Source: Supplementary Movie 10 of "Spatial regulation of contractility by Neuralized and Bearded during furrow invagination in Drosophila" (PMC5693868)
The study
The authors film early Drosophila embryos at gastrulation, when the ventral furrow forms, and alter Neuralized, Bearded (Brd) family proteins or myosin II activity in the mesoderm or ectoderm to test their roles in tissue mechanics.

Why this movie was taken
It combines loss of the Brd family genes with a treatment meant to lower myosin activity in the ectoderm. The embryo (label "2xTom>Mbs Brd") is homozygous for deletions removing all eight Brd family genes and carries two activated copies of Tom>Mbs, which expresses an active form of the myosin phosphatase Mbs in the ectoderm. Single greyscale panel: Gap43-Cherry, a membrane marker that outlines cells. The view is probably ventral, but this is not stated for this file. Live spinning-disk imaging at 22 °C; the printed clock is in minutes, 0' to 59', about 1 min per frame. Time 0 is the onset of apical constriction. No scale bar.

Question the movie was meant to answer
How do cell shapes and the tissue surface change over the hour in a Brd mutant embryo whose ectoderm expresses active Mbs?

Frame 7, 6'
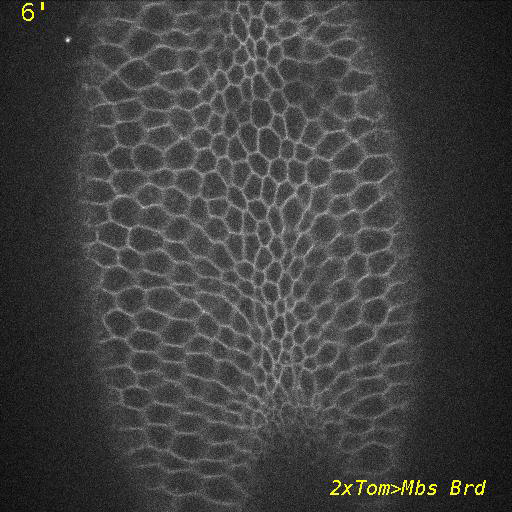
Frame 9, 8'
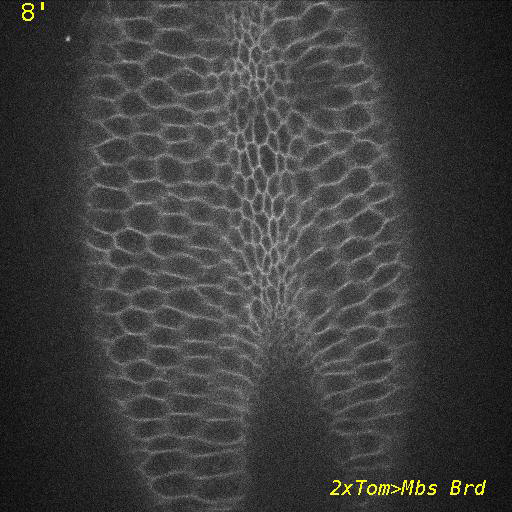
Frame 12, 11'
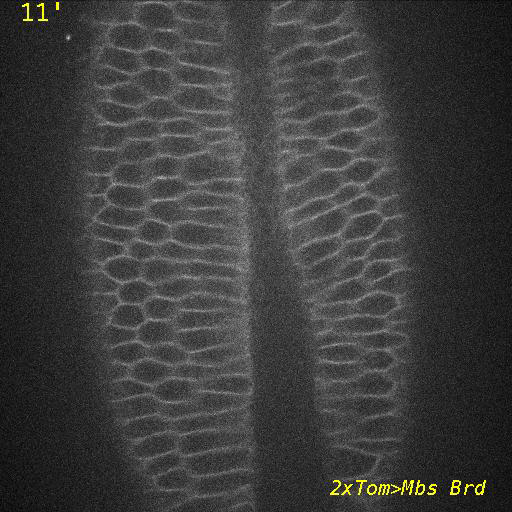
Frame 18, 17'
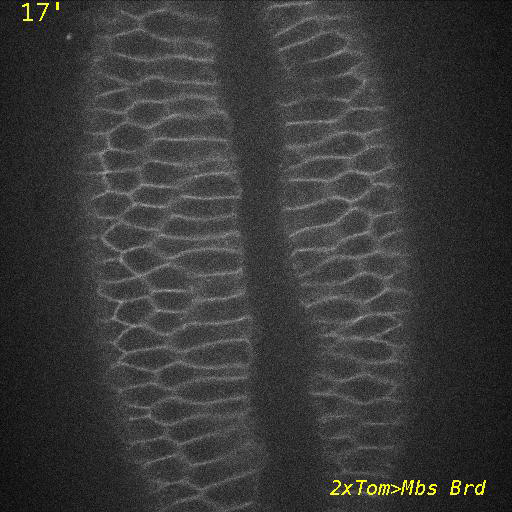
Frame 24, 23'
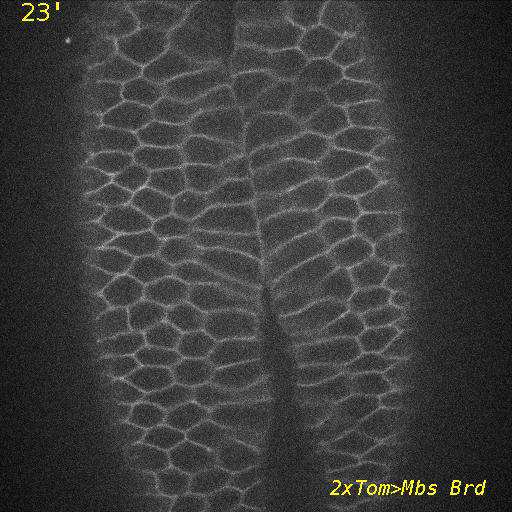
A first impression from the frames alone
Furrow stalls as a wide open trough, slightly re-widens, then shuts quickly. Seen: the constricted mesoderm has sunk by 11', but a broad gap remains. The gap is narrower at 15', wider again at 17'-18', and then shrinks sharply so the lips touch mid-field at 21' and are sealed there by 23'. Lip cells stay stretched toward the midline throughout. Known from the earlier notes: in the wild-type movies the lips meet across most of the field by about 13'. Inference: internalisation looks like two separable steps, sinking and closing. Residual ectodermal resistance or slow mesoderm shortening could hold the second step until a threshold is passed. Lip rolling below the focal plane could exaggerate the re-widening, but would not by itself explain the long delay.

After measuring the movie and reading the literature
Open furrow while its flanks speed inward
In one fly embryo the ventral groove stays open about 8-10 minutes longer than in wild type, yet the tissue beside it is not halted: it moves toward the groove faster and faster while the gap stays about the same width, and where that tissue goes was not seen.

What could not be tested comes first. There is one embryo of this genotype, one imaged plane, no cross-section, and tracking failed close to the lip. Movie 11, listed as the 2xTom>Mbs control, is this same embryo in 10 of 10 frames compared, and its own label says 2xTom>Mbs Brd.

The open furrow is real. The gap averages 32-38 px from 12' to 19' and the lips meet mid-field at 21'-22'. In the wild-type embryo they meet across the middle by about 12'-13'. The re-widening is small, about 14%, and no wider than at 13'. In the membrane profile it appears in 8 of 8 rows in a single frame and reverses in the next, and the fixed bright spot dims in that frame. A focus shift is as good an account as tissue movement. Closure is a gradual zipper; the lowest part is open to 29'.

The claim of a stall does not hold for the visible tissue. Flank patches move toward the midline at 9-10 px/min per side at 12'-13', then at 20-22 at 17'-18' (11 of 12 and 9 of 12 patches accepted), and slow after 20'. All 21 patches that could be followed individually moved inward. From 13' to 18' the flanks converge by about 159 px and the mean gap changes by 2 px. That tissue probably rolls over the lip out of the plane, since the strip beside the lip is too short to hold it unless its cells are crushed. This is inference: no patch was seen crossing, most were lost 20-60 px short, and two stayed on the surface to 24'. Stretching of flank cells may account for some of it.

Other results count against a simple rule that the lips close when inflow ends. Here the gap begins to narrow while flow is still about 37 px/min summed. In wild type the lips meet near peak flow, and the flanks go on converging afterwards. Wild type also re-opens at the posterior.

Fig. 7b of the source shows this furrow open at 15' and Fig. 7a shows 2xTom>Mbs closed at 15'. The delay is thus visible in print, though the passages read describe only rescue from unfolding in 3 of 3 embryos. The two-step view and an ectodermal role in the second step are published. What remains is one embryo in which flanks speed up beside a gap of nearly constant width; cause and mechanism are untested. Cross-sections of several embryos per genotype, with cells followed past the lip, would settle it.

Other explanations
1. Ectodermal resistance holds closure until a threshold (first reader): about 10% as a halt of the flanks. For: Brd alone is slow (right flank 1-7.5 px/min) and does not close fully. Against: here the flanks accelerate above the wild-type peak during the supposed hold. Force was not measured, so a resistance acting only at the lips or in the mesoderm cannot be excluded. 2. Slow mesoderm shortening below the plane: about 20%; untestable here. 3. Optical-section effect: about 55% for the small re-widening (spot dimmest at 17', widening in 8 of 8 rows in one frame and reversed in the next), about 15% for the whole delay. A single basal section was chosen for segmentation. 4. Stretching of flank cells rather than internalisation makes up most of the convergence: about 20%; cell lengths were not measured. 5. Ordinary posterior re-opening: wild-type lowest band goes from 7 px at 12' to 47 px at 22' in a 400 px panel; explains part of the lower field only, since the wild-type middle stays shut. 6. Embryo-to-embryo variation: about 20%, n=1; sinking by 11' is near wild-type time, which speaks against a large clock error.

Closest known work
Nearest opened: PMC9081377 (passages): damage to lateral ectoderm lengthens the transition from constriction to invagination from 4.7 to 22.9 min. Same: ectoderm affects the second step. Different: there the pause comes before the tissue sinks; here it has sunk by 11' and the flanks are moving. PMC8896829 (passages): priming and folding as two stages, mechanical bistability, a pause of about 5 min in 4 mid-stage embryos; it already contains the two-step idea. PMC5693868 (source, opened): same embryo in Fig. 7b, no gap or flow measure found. PMC4846315 (search entry only, not opened): embryo-scale mechanics of gastrulation; may hold related flow data. LEFT AS NEW, in 1 embryo: flanks speeding up beside an open gap of nearly constant width. Search covered open-access titles and abstracts only.

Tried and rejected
Withdrawn from the first draft: 'patches run up to the lip and are lost there' (a check shows most lost short of it, two never leaving the surface) and 'lip closure marks the end of inflow' (wild type contradicts it). First flank tracking was capped at 8 px and saturated, redone in checks. Near-lip patches and the lowest right band correlated poorly and were not used. Profile gap is noisy after 22'. Wild-type flow is jittery (3 to 16 px/min between frames on one side) with as few as 4-5 patches per side at some steps after 16', so the 11'-21' totals (about 305 px here, about 164 px wild type) are rough. Brd was tracked on the right flank only. Movie 11 as control rejected: same embryo.

